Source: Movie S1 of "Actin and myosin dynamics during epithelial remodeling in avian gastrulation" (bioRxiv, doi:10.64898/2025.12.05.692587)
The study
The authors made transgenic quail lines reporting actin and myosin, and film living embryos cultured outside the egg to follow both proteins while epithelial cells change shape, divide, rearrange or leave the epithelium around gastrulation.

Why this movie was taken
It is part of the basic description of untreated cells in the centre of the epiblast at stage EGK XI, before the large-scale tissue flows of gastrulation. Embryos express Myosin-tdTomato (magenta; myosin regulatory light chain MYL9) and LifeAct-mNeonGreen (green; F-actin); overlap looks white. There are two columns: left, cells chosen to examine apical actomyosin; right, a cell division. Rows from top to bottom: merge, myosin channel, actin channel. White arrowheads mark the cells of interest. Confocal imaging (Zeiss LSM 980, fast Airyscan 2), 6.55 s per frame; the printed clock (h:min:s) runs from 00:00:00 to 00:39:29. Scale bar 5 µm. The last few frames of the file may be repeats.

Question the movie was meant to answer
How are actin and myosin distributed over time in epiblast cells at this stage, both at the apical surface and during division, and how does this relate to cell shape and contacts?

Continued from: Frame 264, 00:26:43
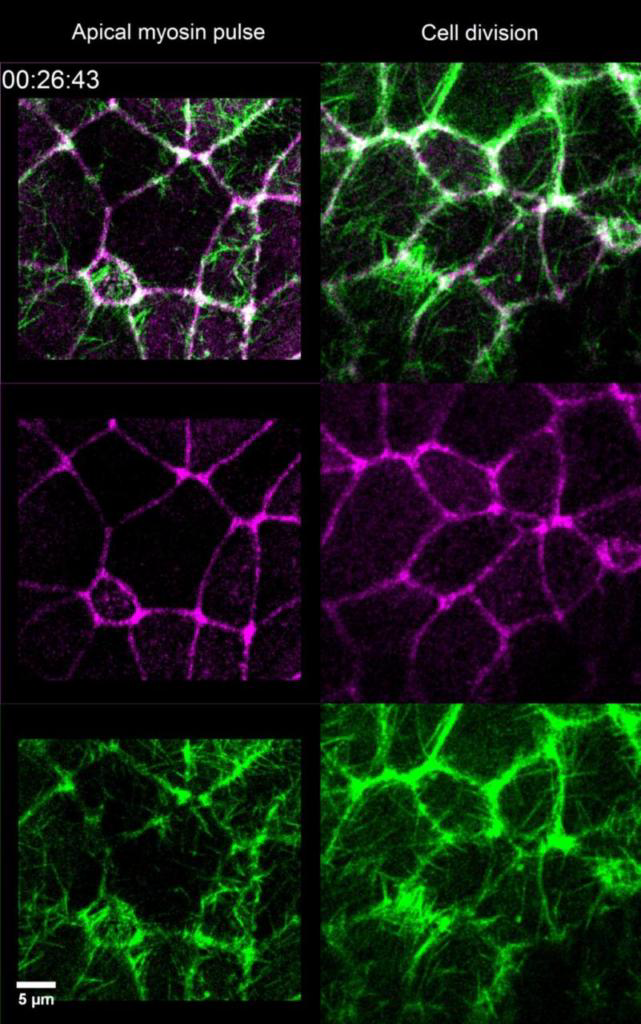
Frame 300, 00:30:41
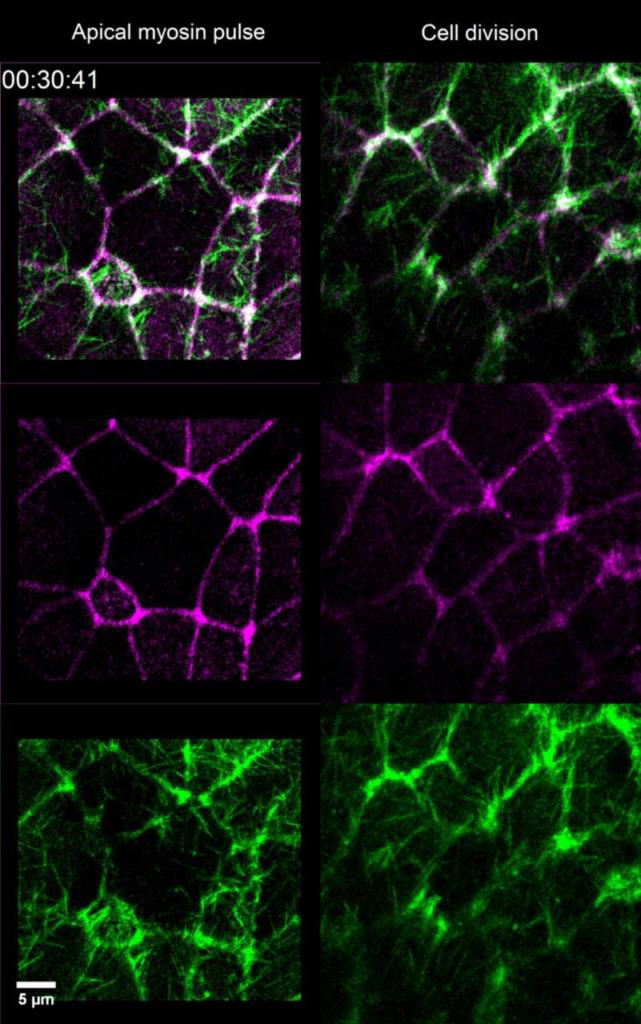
A contact next to the division site is contracting: the border between the upper compartment and its rounded neighbour, the large upper cell, is about 5 µm long at 26:43 and thickens in both myosin and F-actin by 27:23. Myosin peaks near 27:30 as the border shortens to about 3.5 µm by 28:00. Shortening then slows, and at 30:41 a dense stub of roughly 3 µm remains, its excess myosin gone. The upper compartment loses about a seventh of its area over the same interval. Actomyosin enrichment during the fast phase fits active junctional constriction. In other epithelia such shortening can be the first half of a neighbour exchange, but no new contact has opened here, so the border could also re-extend.

The tapered small profile keeps its myosin-lined sides, and the former ring vertex remains actin-rich, so the rebuilt junctions hold. The triangular cell stays compact and filled with F-actin and some myosin, making this a longer-lasting state than its earlier fluctuations, though the edge of the field now cuts across it.

Both markers fade across the field, especially from 29:22 onward, so focal drift or bleaching probably explains the broad loss.

The apical example remains a held image.

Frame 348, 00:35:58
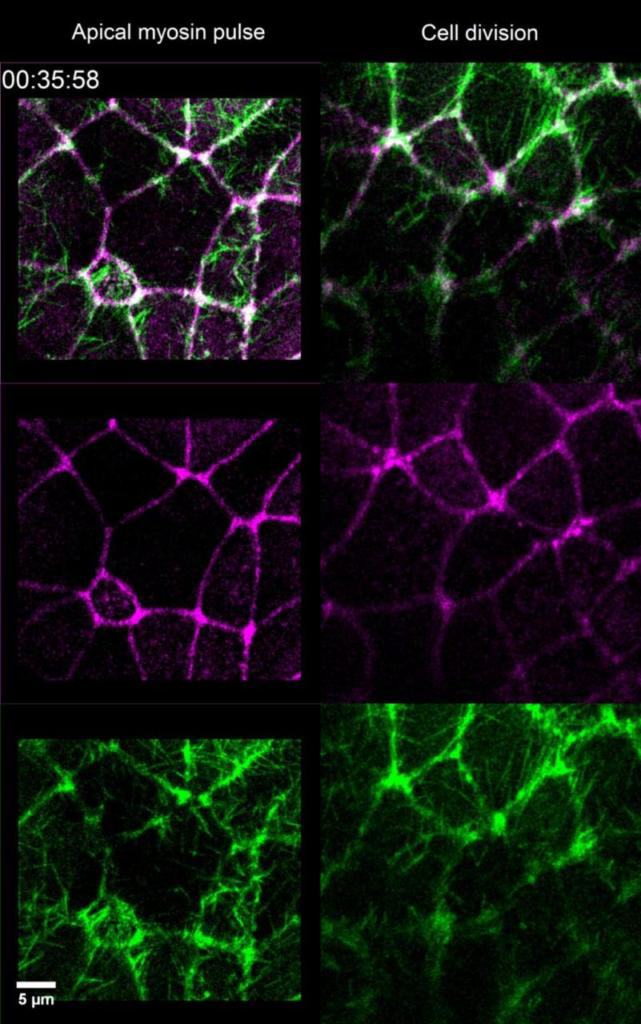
The stub between the upper compartment and its rounded neighbour finishes drawing into a compact, myosin-rich knot by about 31:00–32:00, and four cells then meet there without a new contact opening. The neighbour exchange therefore remains incomplete. In other epithelia fourfold vertices can be transiently stable and hinder such exchanges (PMC11500814).

A second short contact, at the far corner of the upper compartment, gradually draws into a star-shaped vertex. Myosin and F-actin are dense there, which fits junctional shortening, and the compartment broadens as this corner is pulled outward. At the rounded neighbour's other end, near the former ring, a faint contact instead gains myosin and becomes a short bar from about 34:40, so tension may be building there without collapse.

The separate triangular cell is cut by the edge of the imaged field. Its dense F-actin is lost between about 33:30 and 35:00, leaving a mostly myosin-marked patch, but its fate cannot be read.

Both markers dim further until about 32:00, then recover on the upper belts while the lower ones stay faint, so the broad fading was mainly focal drift, not bleaching.

The apical example remains a held image.

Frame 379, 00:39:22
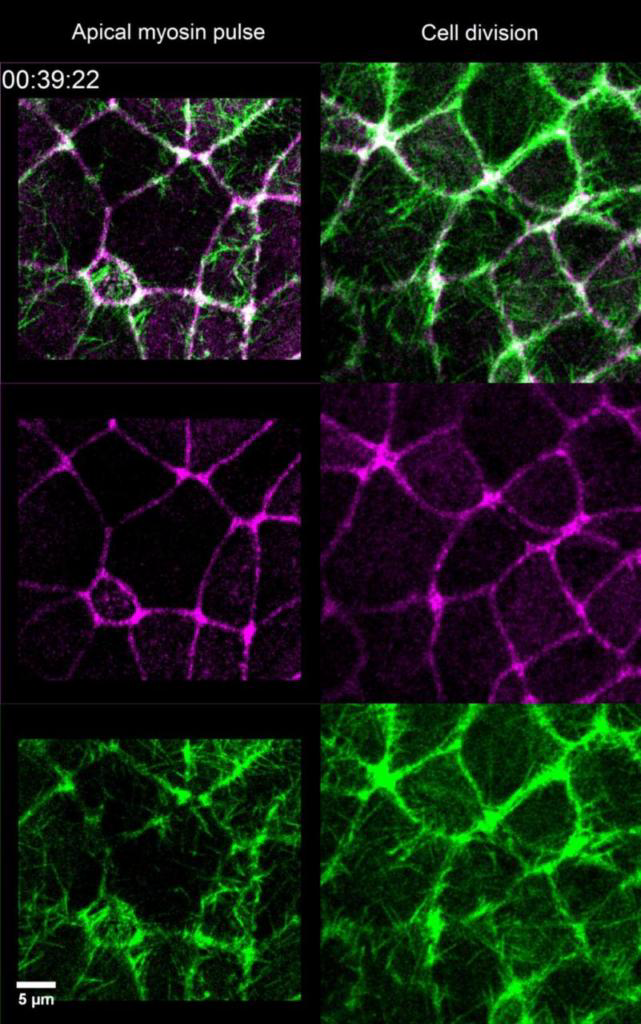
The upper compartment, probably one daughter's apex, expands by about a quarter, from roughly 72 to 92 µm², with most of the gain by 38:35. Its corner at the star-shaped vertex is drawn outward, and its belts stay continuous throughout, so it widens within intact junctions. Better focus could sharpen its edges, but the outline is crisp early in this interval and its vertices move apart.

Between 38:49 and 39:22 myosin and F-actin belts reappear together around the lower cells, whose polygonal outlines are intact. Recovery this abrupt and widespread is mainly a return of focus, so the earlier fading was not junction disassembly.

The knot between the upper compartment and its rounded neighbour still opens no new contact, now more than seven minutes after it became compact, so neighbour exchange stays unfinished. Its myosin declines modestly while thick F-actin bundles persist along the adjoining border, perhaps because holding the vertex needs less myosin than forming it. At the rounded neighbour's other end, the myosin-rich bar persists. The two probable daughters now lie about 8 µm apart with neighbours joined between them.

The apical example is still held.

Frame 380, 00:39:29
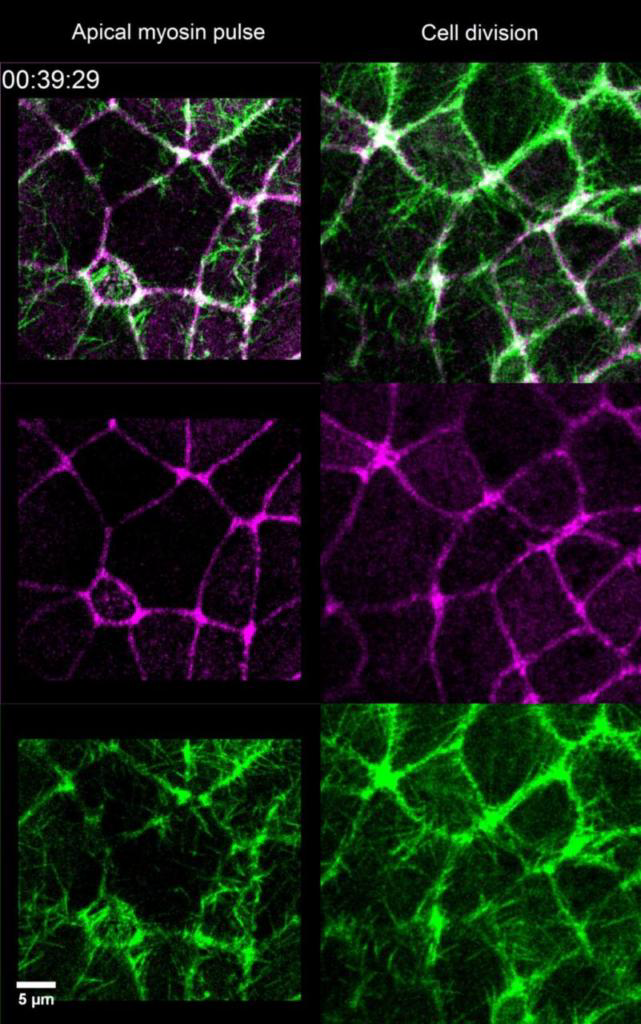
The epiblast junctions do not visibly rearrange in these last 7 seconds. Myosin belts and vertices stay in place, including the unresolved knot, while a few fine apical F-actin filaments change slightly, no more than the usual frame-to-frame flicker. The contrast fits a system with two tempos: apical filaments rearrange within seconds to a couple of minutes, whereas adhesion-anchored junctions usually take minutes to remodel.

Over the whole sequence, myosin moved most dramatically during division, from the cell outline into a ring whose last several micrometres closed in about a minute, and then dispersed into rebuilt junctions. The two probable daughters regained apical area on either side of the old ring, with neighbours joined between them; abscission was never visible. F-actin was more widespread, and its apical mesh often lacked matching myosin, so actin density alone is a poor guide to contraction. In the apical example, before its image was held, weak medial myosin pulses accompanied area changes of about 4–7% in the central cell, while a small neighbour lost and then regained about a fifth of its apex.

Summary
The quail epiblast is held together by actomyosin belts at cell contacts, overlain by a more restless apical actin mesh. A pentagonal cell gained diffuse cortical actin and myosin by 01:32, then moved myosin to two opposite flanks by 03:37. These flanks met between about 04:40 and 05:00, the last several micrometres of the contractile ring closing in roughly a minute. Neighbouring belts stayed attached and were drawn straight toward it. From about 07:09 a small apical profile took shape on each side of the ring remnant, probably the two daughters. Both grew in parallel, from about 20–30 µm² to about 34 µm² at 13:05 and 47 and 53 µm² at 17:09. Two cells from opposite flanks of the furrow met between them, so the daughters lay about 4 µm apart by 23:39 and 8 µm at the end. From 27:23 a contact of one daughter gained myosin and shortened, quickly to about 28:00, then slowly into a four-cell vertex by 31:00–32:00 that persisted to the end. In the apical example, the central cell's area fell and rose by 4–7% as medial myosin rose and fell, and a small neighbour reversibly lost about a fifth of its apex. That panel is frozen from about 14:50, and focal drift limits later readings of the division.

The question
Largely for division, partly for pulses. Myosin concentrates in junctional belts and vertices, with weaker, changing medial signal; F-actin shares the belts but also forms apical filaments and meshes, often without matching myosin (00:00:00, 13:05 to 17:09). During division, myosin shifts from the outline to a closing ring, contacts converge without visible breaks, and junctions are rebuilt with neighbours between the probable daughters (03:37 to 23:39). In the central apical cell, area and medial myosin vary inversely (correlation about −0.6 after removing slow trends), most clearly around 00:33 to 03:00, which fits weak, reversible pulses. The small cell's larger shrinkage between 01:30 and 06:30 came with rising F-actin but no rise in medial myosin. With one example of each, and no membrane or nuclear marker, force, causality, lineage and abscission remain unresolved.

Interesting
1. Neighbours joined between the two probable daughters within minutes of ring closure. Division-mediated intercalation is known in chick epiblast (PMC7511600), and here the intercalating cells were those squeezed at the furrow's flanks. I am confident in the new contact, less so in lineage. A membrane marker with sister tracking, and local myosin inhibition in the flanking cells, would test whether ring pulling brings them together.

2. A daughter's contact shortened with a burst of myosin into a four-cell vertex that opened no new contact for over seven minutes. It could be a stalled neighbour exchange. I am confident in its persistence, unsure of the cause. Laser ablation of adjoining belts, and comparing contacts near and far from divisions, would test this.

3. Two neighbouring cells contracted differently: the large one in brief pulses tracking medial myosin, the small one in a slow, deeper constriction accompanied by F-actin. Small apices may deform more easily, or junctional pulling may dominate there. This is tentative, from one pair, and focal change could contribute. Tracking many cells in three dimensions, with optogenetic RhoA activation in medial versus junctional pools, would distinguish these.

